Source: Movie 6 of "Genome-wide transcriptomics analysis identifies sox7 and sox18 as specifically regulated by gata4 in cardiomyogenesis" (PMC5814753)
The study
The authors use Xenopus laevis animal cap explants, a pluripotent stem-cell-like tissue, as a cardiogenic assay. A low dose of Activin mRNA is injected to direct the explants towards heart muscle, and morpholinos (MOs) are used to knock down GATA and SoxF transcription factors to test their roles in heart muscle differentiation.

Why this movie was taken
It is one of a set comparing live explants that were uninjected, Activin only, Activin plus control MO, or Activin plus sox7 MO, sox18 MO or both. This one is the Activin plus sox18 MO condition: activin βB mRNA (50 fg per embryo) and sox18 MO (30 ng for single knockdown) injected at the one-cell stage, with explants filmed at control stage 45. Single panel of many separate explants, filmed with a colour camera on a stereo microscope; no fluorescent marker is described. Frame interval, real duration and scale are not stated.

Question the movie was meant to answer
Do explants that received sox18 MO show rhythmic movement, in which explants and how much, and what shape do they have?

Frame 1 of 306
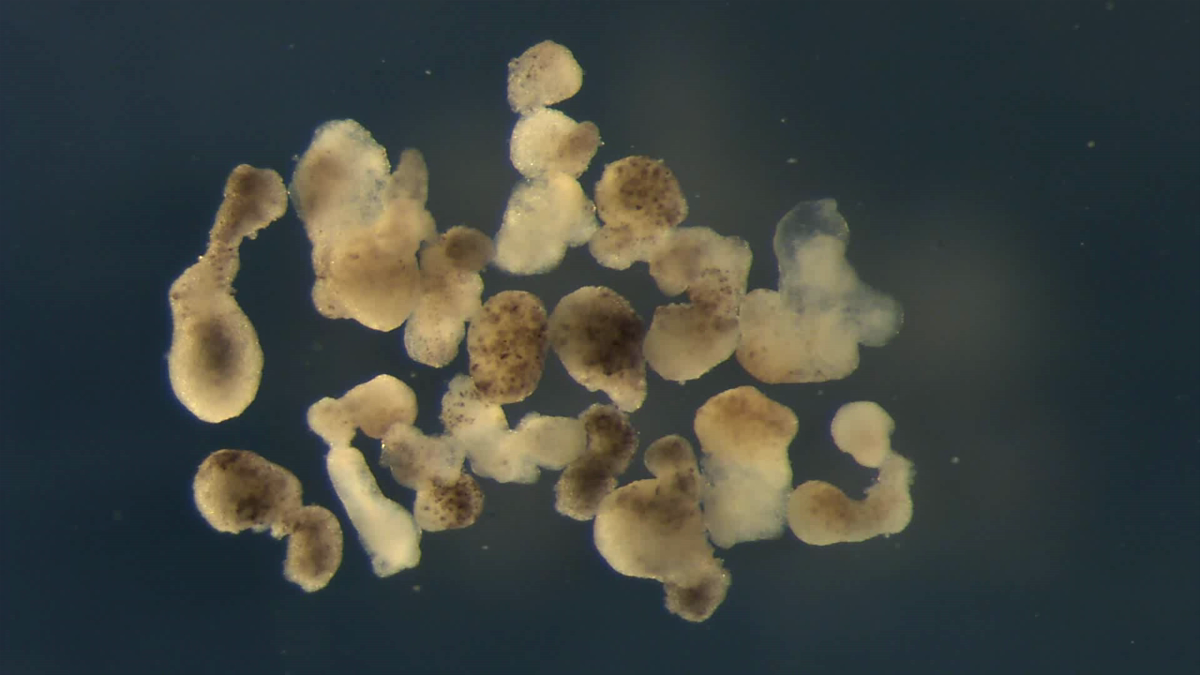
These explants are pieces of blastula animal cap, pluripotent cells that, left alone, form ciliated epidermis. Activin signals through Smad2/3, and at a low dose it can direct such cells toward mesendoderm and heart muscle; here every cell inherited activin βB mRNA and a morpholino blocking Sox18, a SoxF transcription factor. If cardiomyocytes differentiate, couple electrically and assemble sarcomeres, calcium transients should make part of an explant twitch rhythmically, pulling on its neighbours. The test is whether that still happens without normal Sox18 levels. With no reporter, tissue movement is the only readout, and it shows contraction rather than cardiac identity itself.

By control stage 45 the explants have clearly undergone morphogenesis. Roughly twenty bodies, some touching, are rarely simple spheres: many are lobed, waisted or elongated, consistent with mesoderm induction and convergent extension. One has a pear-shaped body with a dense core, joined by a narrow neck to a smaller pigmented lobe. Others carry translucent swellings, probably fluid-filled vesicles under thin epithelium, and several are speckled with pigment, either melanophores or retained egg pigment. Margins are largely intact, so the tissue looks viable. A single still cannot reveal beating, so which explants contract, if any, remains open.

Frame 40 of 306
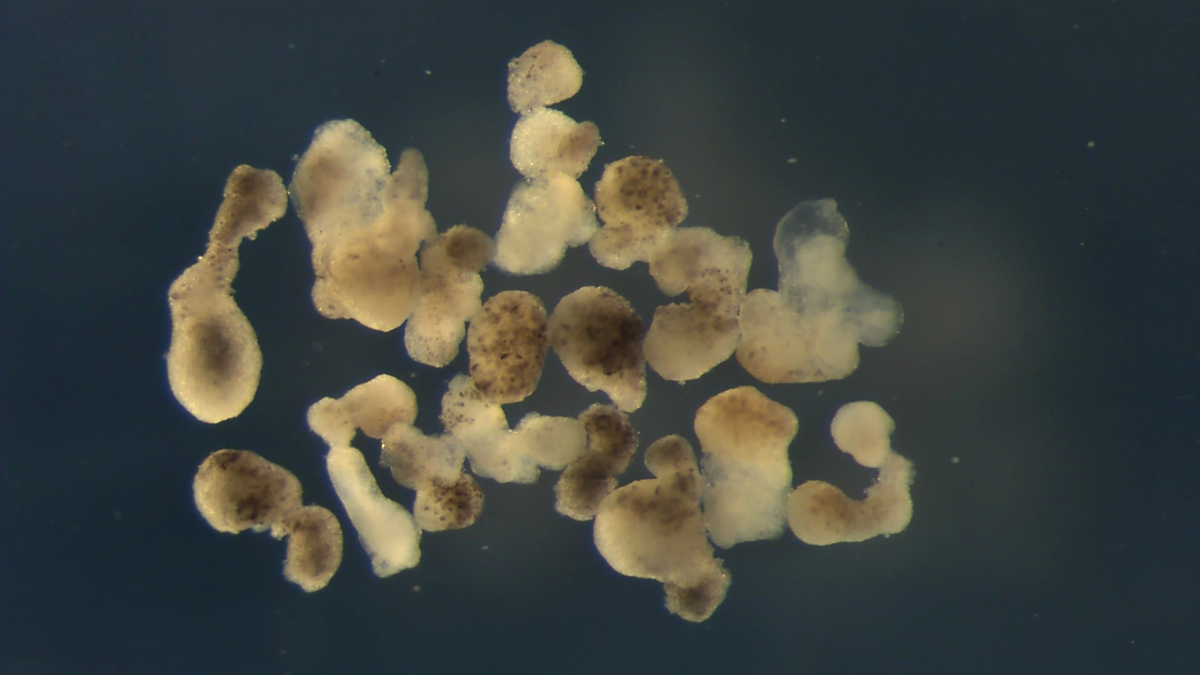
Two explants now contract and relax, so some tissue still carries working contractile cells despite the sox18 MO. In the first, a small dark lobe perched on a freckled explant, squeezed beside the large lobed one, is jerked outward over about ten frames and then eases back more slowly; the far end of the same explant is tugged moments later, as expected if one contracting patch pulls on attached tissue. In the second, the pale explant at the foot of the column of three draws in the outer wall of its side bud by roughly a tenth of the bud's width, holds it for about ten frames and lets it spring back, while the flank just beside it bulges very slightly. Shortening at nearly constant volume would do this. Both look like muscle strokes, cardiac or skeletal; one stroke each does not yet show rhythm.

The pear-shaped explant behaves differently. It turns and slides slowly as one body, by only about a pixel's worth of its outline, with no return. Beating cilia on its epidermis or a current in the medium could push it, but neither is seen. The other explants keep their shapes.

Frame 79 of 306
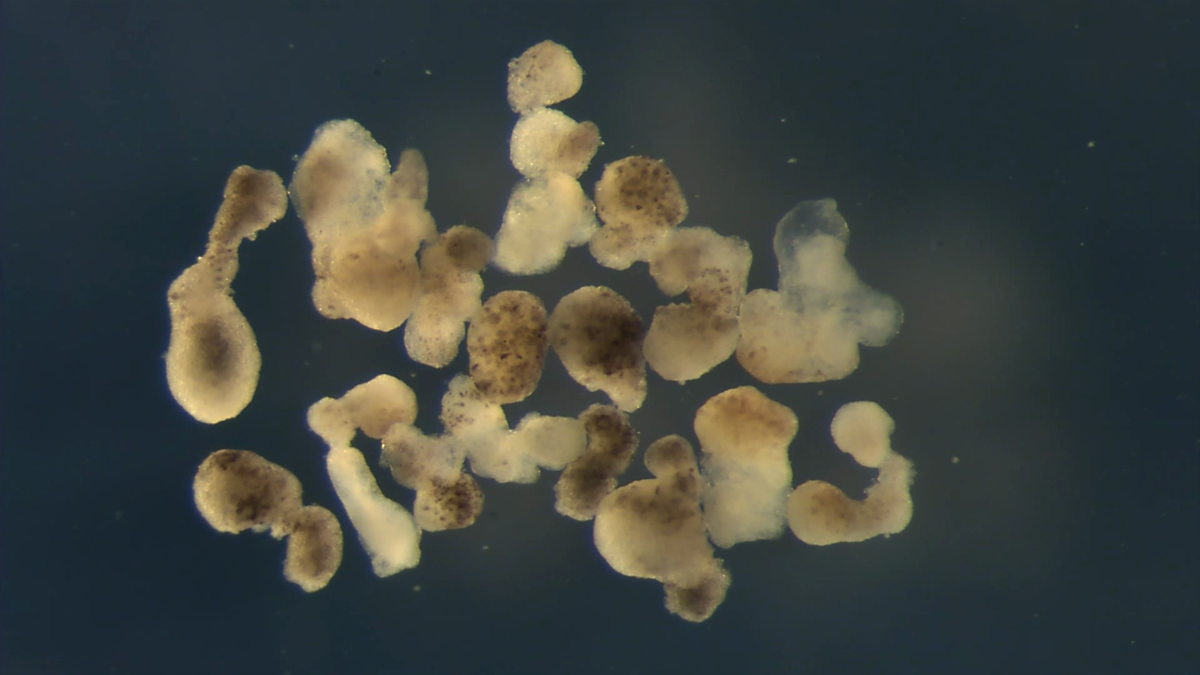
Both contractile explants spend most of this stretch relaxed. The dark lobe on the freckled explant settles back to its resting position within a few frames and stays there, then begins to jerk outward again at the very end, about 60 frames after its first stroke began. The side bud of the pale explant stays extended throughout. Long rest between short strokes is what a slowly paced muscle patch would show, with calcium cleared and the tissue stretched back by its elastic surroundings. The two explants did not start this second cycle together, which suggests separate pacemakers rather than one mechanical disturbance shaking both, although one cycle is thin evidence.

The pear-shaped explant continues its slow one-way movement. Its bulb shifts a little farther from the cluster while its pigmented lobe slides along the explant's own length, so the whole body turns, not just the bulb. There is no return stroke, which still favours a push from cilia or medium flow over muscle. The remaining explants are still.

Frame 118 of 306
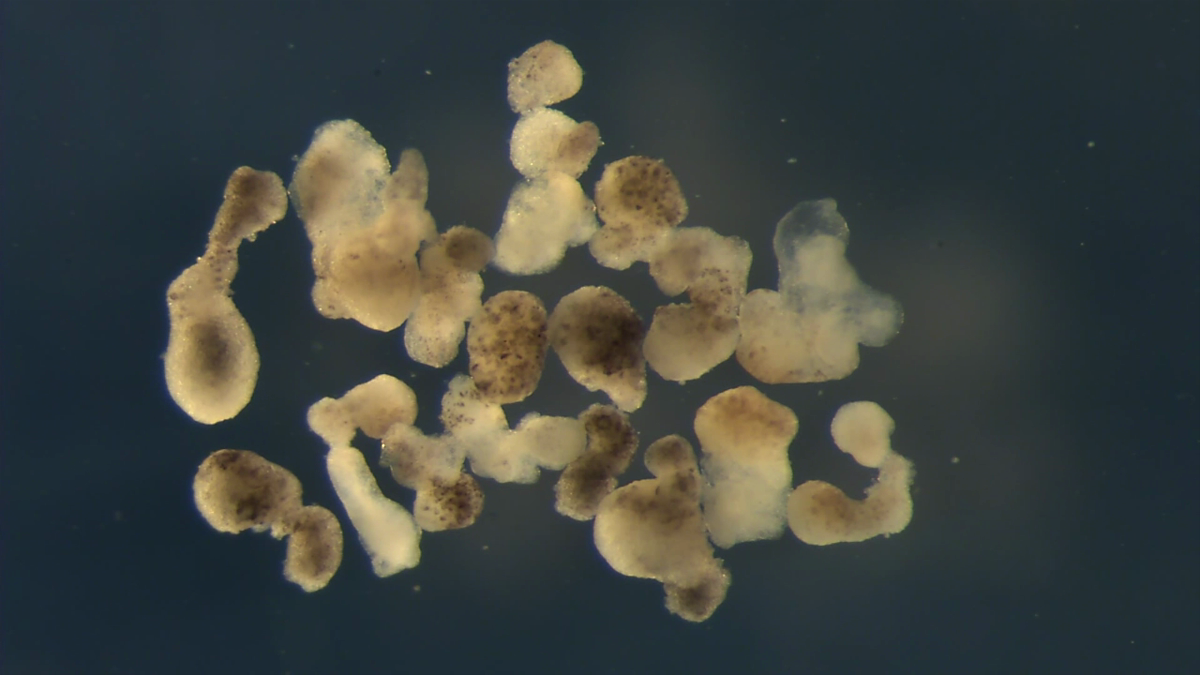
Both contractile explants beat a second time, so the movement is now repetitive. The dark lobe reaches full displacement early in this stretch and then relaxes slowly, and the far end of the freckled explant again follows it by a few frames. The pale explant's side bud pulls in a few frames later, by the same amount as before, holds, and re-extends; about 80 frames separate its two strokes, against about 60 for the dark lobe. Two different intervals, each with its own repeatable stroke, point to at least two independently paced muscle patches. Such spontaneous, stereotyped cycles fit cardiomyocytes better than the irregular twitches expected of Activin-induced skeletal muscle, though no marker identifies the cells.

A third site gives a single brief twitch: the rim of the translucent top of the large lobed explant dips inward very slightly and recovers. Once is too little to call it a beat. The pear-shaped explant keeps turning slowly as a rigid body, its bulb and pigmented lobe both displaced, without recoil.

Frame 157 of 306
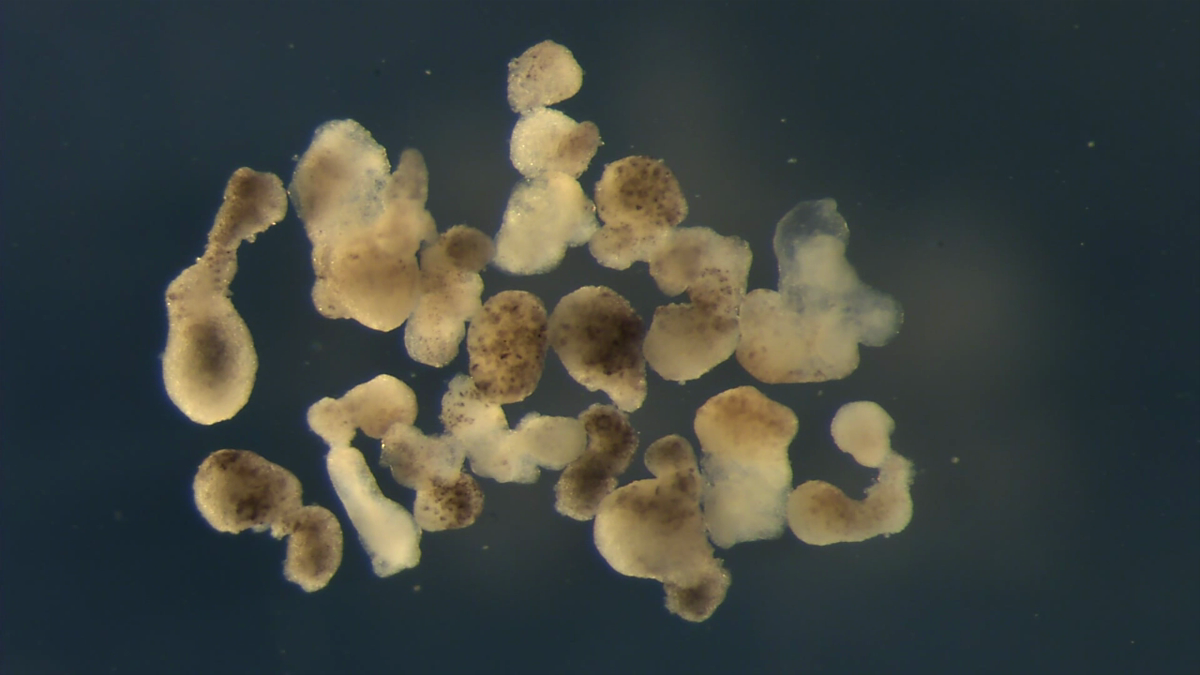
The dark lobe on the freckled explant beats a third time, 54 frames after its second stroke began, with the same quick outward jerk and slow return. The far end of that explant is pulled slightly after it, so force still passes through the tissue between them. Three near-equal cycles make a rhythm: a patch of muscle that depolarises spontaneously, contracts as calcium rises and relaxes as calcium is pumped away. Heart muscle is the most likely identity. The pale explant's side bud stays extended for the whole stretch, so its slower patch is between beats, and the stroke in the freckled explant does not trigger it. The two are therefore not electrically coupled, as expected for separate explants.

The contracting areas are small, and most explants show no repeated movement. The pear-shaped explant goes on turning and sliding as one body, somewhat faster than before and still in one direction. That is unlike a beat, and ciliary propulsion or medium flow remains the probable cause.

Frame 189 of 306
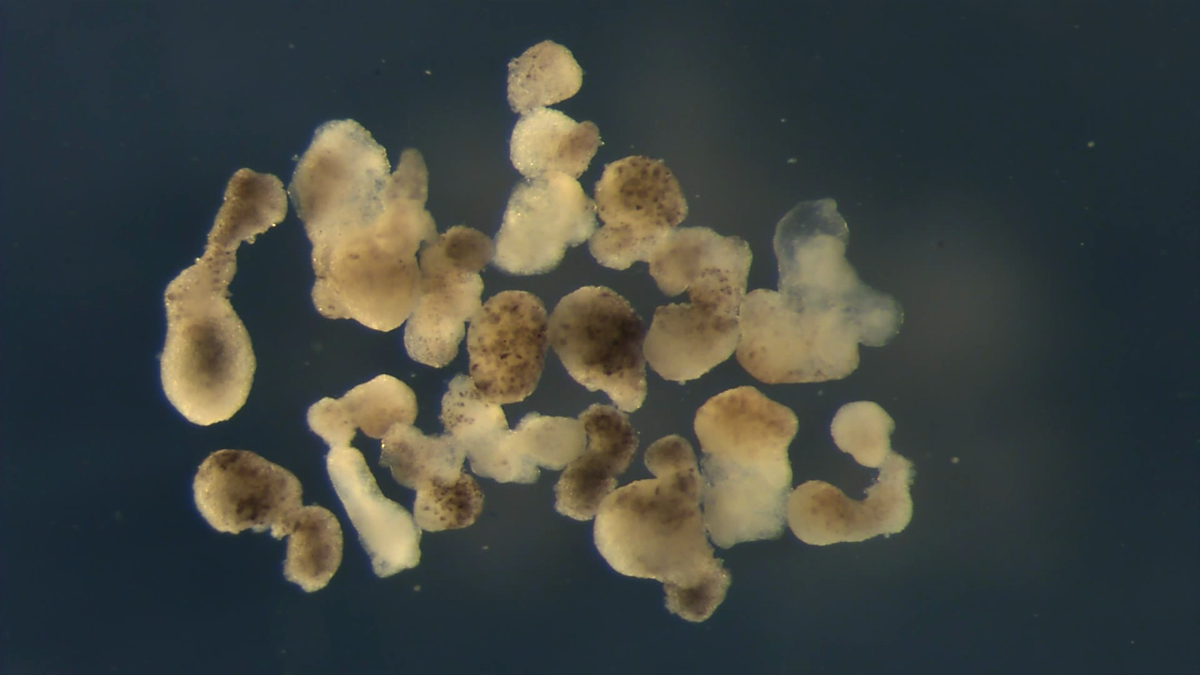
The beating explants change over: the dark lobe finishes relaxing at the start and then rests, while the pale explant's side bud starts its third stroke near the end and is almost fully drawn in by the last frame. That stroke begins about 91 frames after the previous one, compared with 80 before, so this patch keeps a slower and less even rhythm than the dark lobe. Uneven pacing could reflect few or immature pacemaker cells, but that is a guess.

In intact Xenopus tropicalis, heart contractions begin around stage 35 (PMC2786259), so beating heart muscle is plausible in Xenopus laevis explants at control stage 45. What stands out is how little tissue takes part: two clear sites among roughly twenty explants. The pear-shaped explant continues to turn as a rigid body, its pigmented lobe sliding along while its bulb moves away from the cluster, again with no return.

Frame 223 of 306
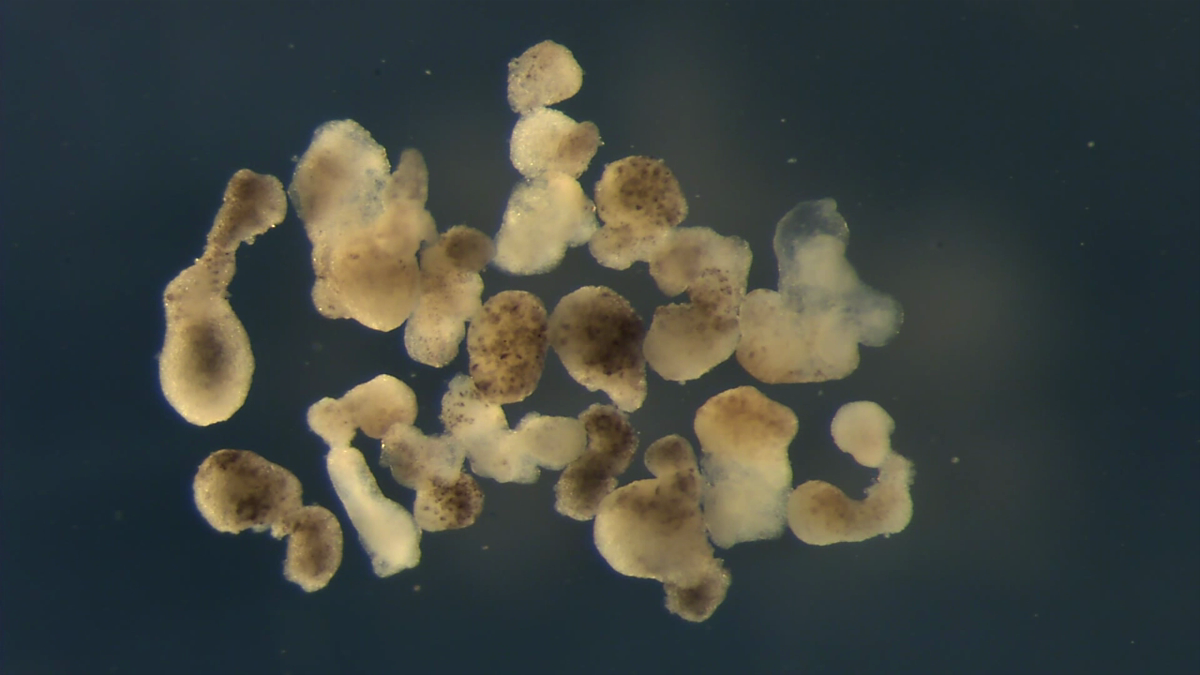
The dark lobe beats a fourth time, 60 frames after its third stroke began, and the pale explant's side bud holds its third contraction briefly and then re-extends. Each stroke nearly repeats the size of the earlier ones, so neither patch is visibly tiring. The bud holds its contracted state longer relative to its rise than the dark lobe does; a longer calcium transient would prolong contraction, but geometry could also hide part of the dark lobe's stroke.

SoxF proteins cover for one another in other tissues: in mouse retinal vessels, loss of a single family member has almost no effect on vascular development (PMC4667919). Sox7 or residual Sox18 could similarly have allowed some heart muscle to form here. By the end, the rim of the large lobed explant begins to dip again, as it did about 120 frames earlier. The pear-shaped explant's slow turn is losing speed, still without springing back.

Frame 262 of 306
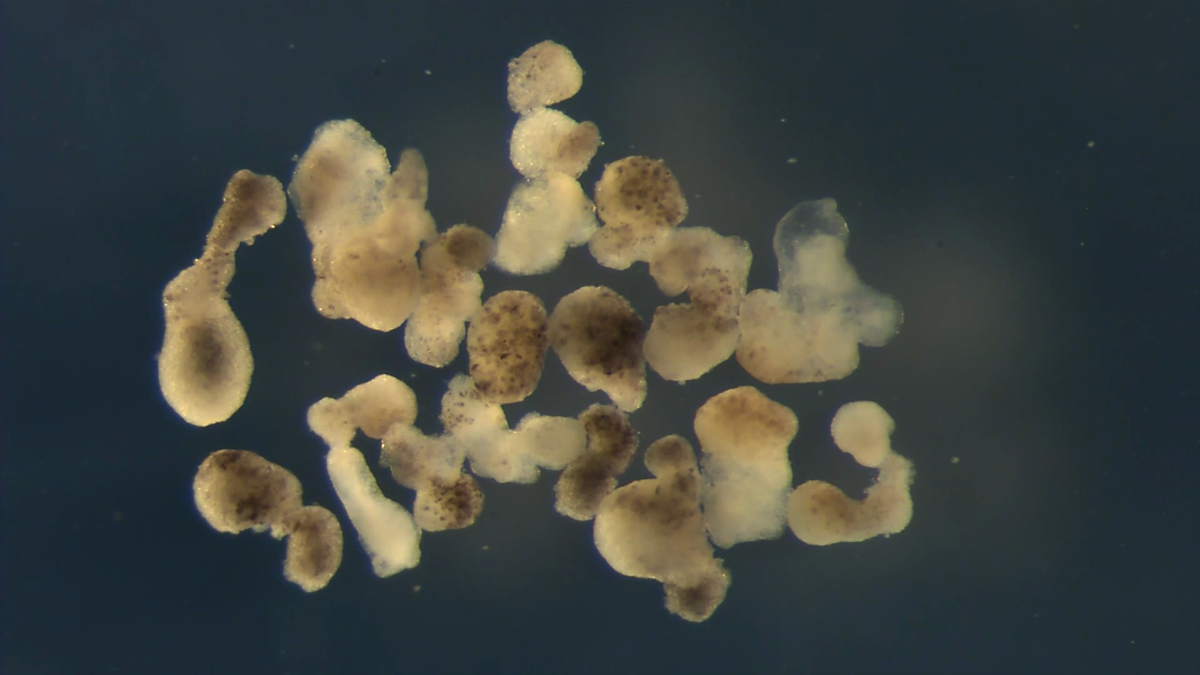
The freckled explant beats a fifth time, its dark lobe jerked to full displacement just as this stretch ends, 58 frames after the fourth stroke began. Its intervals have stayed between 54 and 60 frames, regular enough to indicate a stable pacemaker. The pale explant's side bud rests throughout, extended between its slower beats.

The rim of the large lobed explant dips inward again early on and recovers, about 124 frames after its first dip and by the same tiny amount. Two matching dips suggest a third, very slow contractile patch beneath the thin wall, but two are too few to establish a rhythm, and they do not coincide consistently with strokes in either other explant. The pear-shaped explant barely turns now. Its bulb, neck and pigmented lobe have all rotated through nearly the same small angle, so the body has swung as one piece and the neck has not given way; it may be settling against a neighbour or simply losing whatever pushed it.

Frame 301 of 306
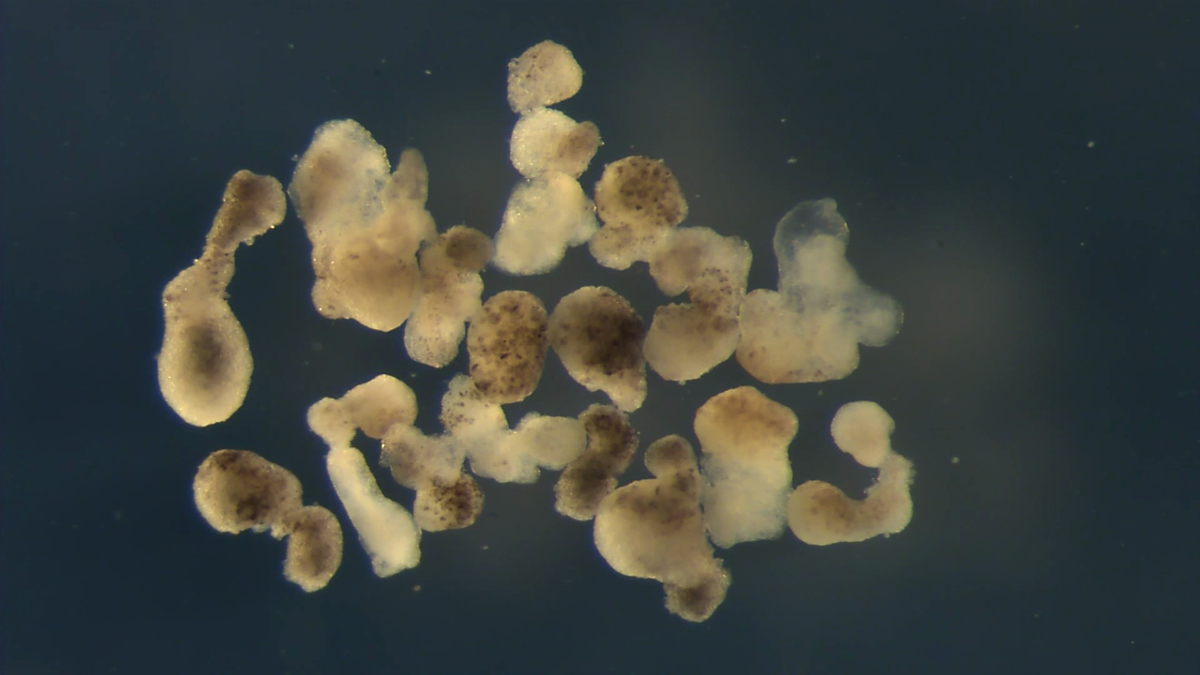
The freckled explant relaxes from its fifth beat and rests, while the pale explant's side bud makes its fourth stroke, drawing in, holding and nearly completing its return by the end. That stroke began about 96 frames after the third, so the bud's intervals have lengthened from 80 to 91 to 96 frames. The bud may be slowing, or simply irregular; four strokes cannot separate these. The stroke itself is undiminished, which argues that pacing rather than contractile force is changing.

Two explants therefore beat repeatedly, and a third may twitch rarely, among roughly twenty. Cells under the sox18 MO can still form contracting muscle, but little of it reaches the surface. Fewer cardiomyocytes, immature ones or muscle buried too deep would each look alike here. Troponin or cardiac myosin staining would show how much heart muscle formed. The pear-shaped explant has almost stopped turning.

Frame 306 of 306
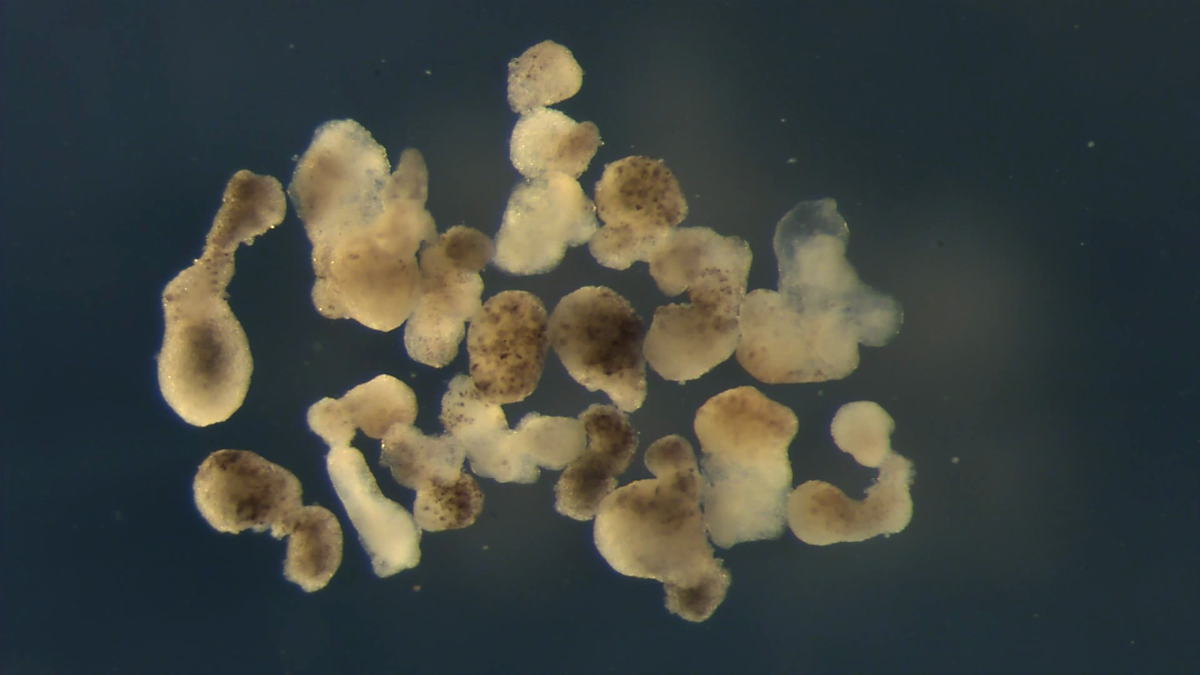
Both beating explants are at or near rest over these last few frames. The pale explant's side bud finishes re-extending after its fourth stroke, and the dark lobe of the freckled explant stays relaxed, with its next stroke due at about this point in its cycle of nearly 60 frames. The stretch is much shorter than either cycle, so quiet here means diastole rather than loss of beating. The pear-shaped explant no longer visibly moves.

Contraction survives in a small part of this sox18 MO group, which argues against an absolute need for Sox18 in making contractile tissue, provided the knockdown was effective. Partial knockdown or cover by other SoxF proteins could explain the survivors. The lobed and waisted shapes are weak evidence by comparison, because some bodies could be caps that adhered and partly fused.

